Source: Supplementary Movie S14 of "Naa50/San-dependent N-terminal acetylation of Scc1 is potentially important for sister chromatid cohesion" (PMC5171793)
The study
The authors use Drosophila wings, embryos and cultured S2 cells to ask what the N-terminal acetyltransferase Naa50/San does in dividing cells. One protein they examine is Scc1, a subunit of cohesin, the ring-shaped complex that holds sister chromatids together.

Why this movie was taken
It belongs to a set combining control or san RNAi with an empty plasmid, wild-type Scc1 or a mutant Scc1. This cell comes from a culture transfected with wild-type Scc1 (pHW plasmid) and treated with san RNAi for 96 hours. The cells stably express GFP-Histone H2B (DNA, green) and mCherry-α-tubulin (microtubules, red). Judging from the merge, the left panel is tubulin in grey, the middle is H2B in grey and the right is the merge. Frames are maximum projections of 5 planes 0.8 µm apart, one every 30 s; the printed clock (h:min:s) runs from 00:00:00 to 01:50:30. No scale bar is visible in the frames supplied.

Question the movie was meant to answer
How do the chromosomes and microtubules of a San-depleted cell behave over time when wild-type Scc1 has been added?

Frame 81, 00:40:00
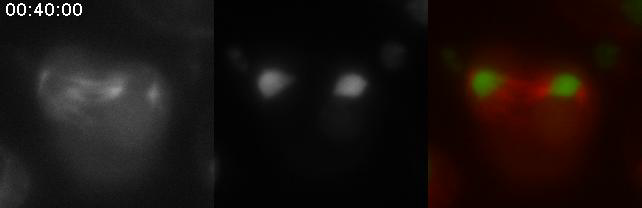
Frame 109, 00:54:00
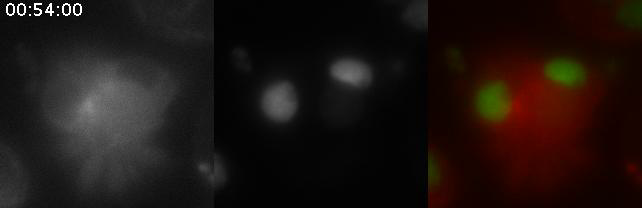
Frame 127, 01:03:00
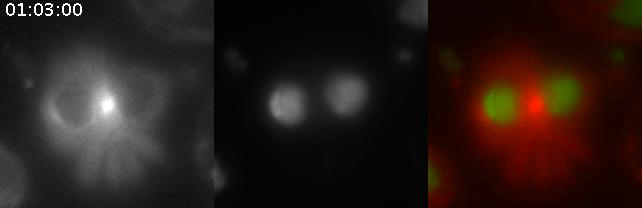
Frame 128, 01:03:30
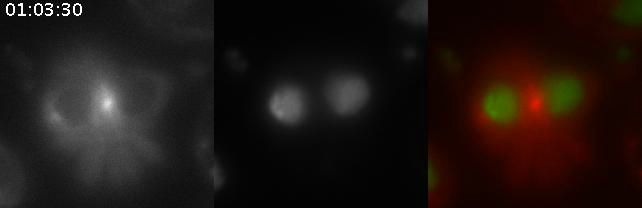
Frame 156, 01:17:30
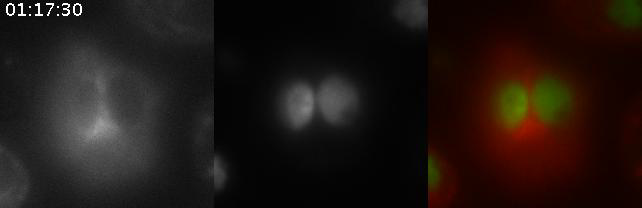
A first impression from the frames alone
Cytokinesis probably fails after orderly chromosome segregation, leaving a binucleate cell. Seen: chromatids separate cleanly with no lasting H2B bridge. A cleft forms on the side nearest the spindle (about frames 80-90) and is no longer distinct by about frame 100. Two nuclei later lie inside one smooth tubulin outline with continuous cytoplasm below them. Inference: the furrow regressed. If wild-type Scc1 restores alignment and segregation in San-depleted cells, this could expose a separate, cohesin-independent San function in cytokinesis. Scc1 overexpression, light damage or ordinary S2 failure are equally open. According to the notes, the companion control-RNAi movies end with a microtubule bridge between daughters.

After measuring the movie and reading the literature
Cell separates chromosomes but fails to divide
One San-depleted fly cell given extra Scc1 separates its chromosomes cleanly, starts to pinch, then relaxes into what looks like one cell with two nuclei; one of three control cells in the same paper probably does the same, so the failure cannot be put down to loss of San.

What cannot be tested comes first: there is no membrane marker, no second cell of this condition and no count of binucleate cells, so the cause of what follows is inference.

In the one San-depleted, Scc1Wt cell filmed (1 of 1), chromosomes separate cleanly and the cell then fails to divide. After anaphase it takes on two lobes with a cleft on the spindle side. At one threshold the cleft deepens to about 7 px by frames 92-98 and is gone by 110; at a stricter one it is irregular and the outline rounds up only by frame 160, so the closing time is uncertain. The midzone bundle disperses without forming a tight bridge. The nuclei return from 94 px to 24 px apart, then drift to 42 px, with one microtubule focus between them. They end in one smooth outline with unbroken cytoplasm beneath. Brightness jumps hit both channels and do not explain this.

Nothing here ties the failure to San. Of three control cells that exit mitosis in the films opened, one, S1, probably does the same: a deeper furrow (waist 47 px, lobes 73-75 px), then rounding and nuclei falling from 108 to 31-51 px apart. Against this, its nuclei end at different depths and two round outlines appear late, so stacked daughters remain possible. The other two, S11 and S13, keep nuclei at 83% and 98% of greatest separation, but are followed only 31-35 min. S12 and S15 do not exit mitosis. One of one against one of three decides nothing statistically. Controls in a Drosophila-cell screen average about 1% binucleate; imaging light might raise that, untested.

A large round body, weakly H2B-positive, lies in this cell from the first frame and moves into the gap at frames 112-118. The nucleus beside it is flattened while it is there. Thick cytoplasm could explain part of its signal, and it arrives late, so obstruction, as reported for engulfed cells in mouse progenitors, is only a possibility.

I found no mention of failed division in the paper; Figures 2, 3 and 7 stop early or count other things. The event is real in this cell, unreported and probably ordinary. What is left is a caution: rescue here was scored by chromatids and mitotic index, not by completed division. Blind counts of binucleate cells in fixed, unimaged cultures would settle it.

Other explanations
1) San has its own, cohesin-independent role in cytokinesis. For: the depleted cell fails (1 of 1), 2 of 3 controls do not within their films. Against: control S1 probably fails; San-depleted cell of S9 (Fig 3C) shows separated daughter nuclei at the last still, 00:42 (movie not opened, completion not shown). Missing test: binucleate counts by condition. About 0.10. 
2) Scc1 transfection or overexpression. Against: S13 (control RNAi + Scc1Wt, 1 cell) keeps a midzone bundle and nuclei 91 px apart; total Scc1 reported unchanged. Not shown that any filmed cell carries the plasmid. About 0.05. 
3) A large round inclusion, weakly H2B-positive, obstructs the furrow (1 cell). For: present from frame 1; H2B 35.7 inside against 21.8 around at frame 6; moves with the right daughter at frames 82-109 and into the gap at 112-118; right nucleus elongated beside it (aspect 1.71 at frame 104), 1.13 once it has left at 112. Against: S1 shows no such body; tubulin is slightly brighter over it (1.02-1.15), so thick cytoplasm is possible; right-nucleus aspect was already 1.38 at frame 84 and the left nucleus reaches 1.40 at 96 without it; it reaches the gap after or during closing. About 0.12. 
4) No failure: daughters pressed together or stacked. Against: single outline, unbroken cytoplasm, single microtubule focus. Missing: membrane marker. About 0.10. 
5) Chromatin bridge. None visible in H2B; ultrafine bridges untestable. About 0.02. 
Rivals 1-3 and 5 concern cause; rival 4 denies the event.

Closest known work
Nearest, opened at passages: PMC528723, Drosophila-cell cytokinesis screen, controls average about 1% binucleate. Same: binucleate outcome without a specific depletion. Differs: fixed cells (Kc167 in the figures read), no San; whether San is a hit was not checked. 
PMC9816111 (opened at passages): engulfed cells inside dividing mouse progenitors go with longer mitosis and abnormal cytokinesis; bears only on the inclusion rival. 
Abstract only: PMC11090133, hepatocytes binucleate by late furrow regression; PMC4891019 and PMC4910772, fibres cause binucleation; PMC10620154, imaging light causes mitotic defects. 
PMC5171793 is the source. Searches on Naa50/San with cytokinesis returned no paper on that link. 
Left as new: only that this published 'rescue' example cell itself appears to end binucleate, and that one control example probably does too.

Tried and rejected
Splicing or repeated frames as the cause of apparent regression: rejected. Waist width alone as furrow measure: uninformative in S14 because the cleft is shallow. Solidity: useful but affected by basal protrusions and threshold. Late S11/S13 waist widths are inflated by bent bridges and neighbours, so distance was used for both and solidity for S11 (solidity was not measured in S13). Brightness profiles across the seam show no dark boundary but cannot resolve a membrane. Return of the dim body at the end: a haze is seen under the left nucleus at frames 213-222, but the numbers do not support it: the zone falls from 53.5 to 41.8 between frames 196 and 222, swamped by nuclear glare. First script failed on a missing module.

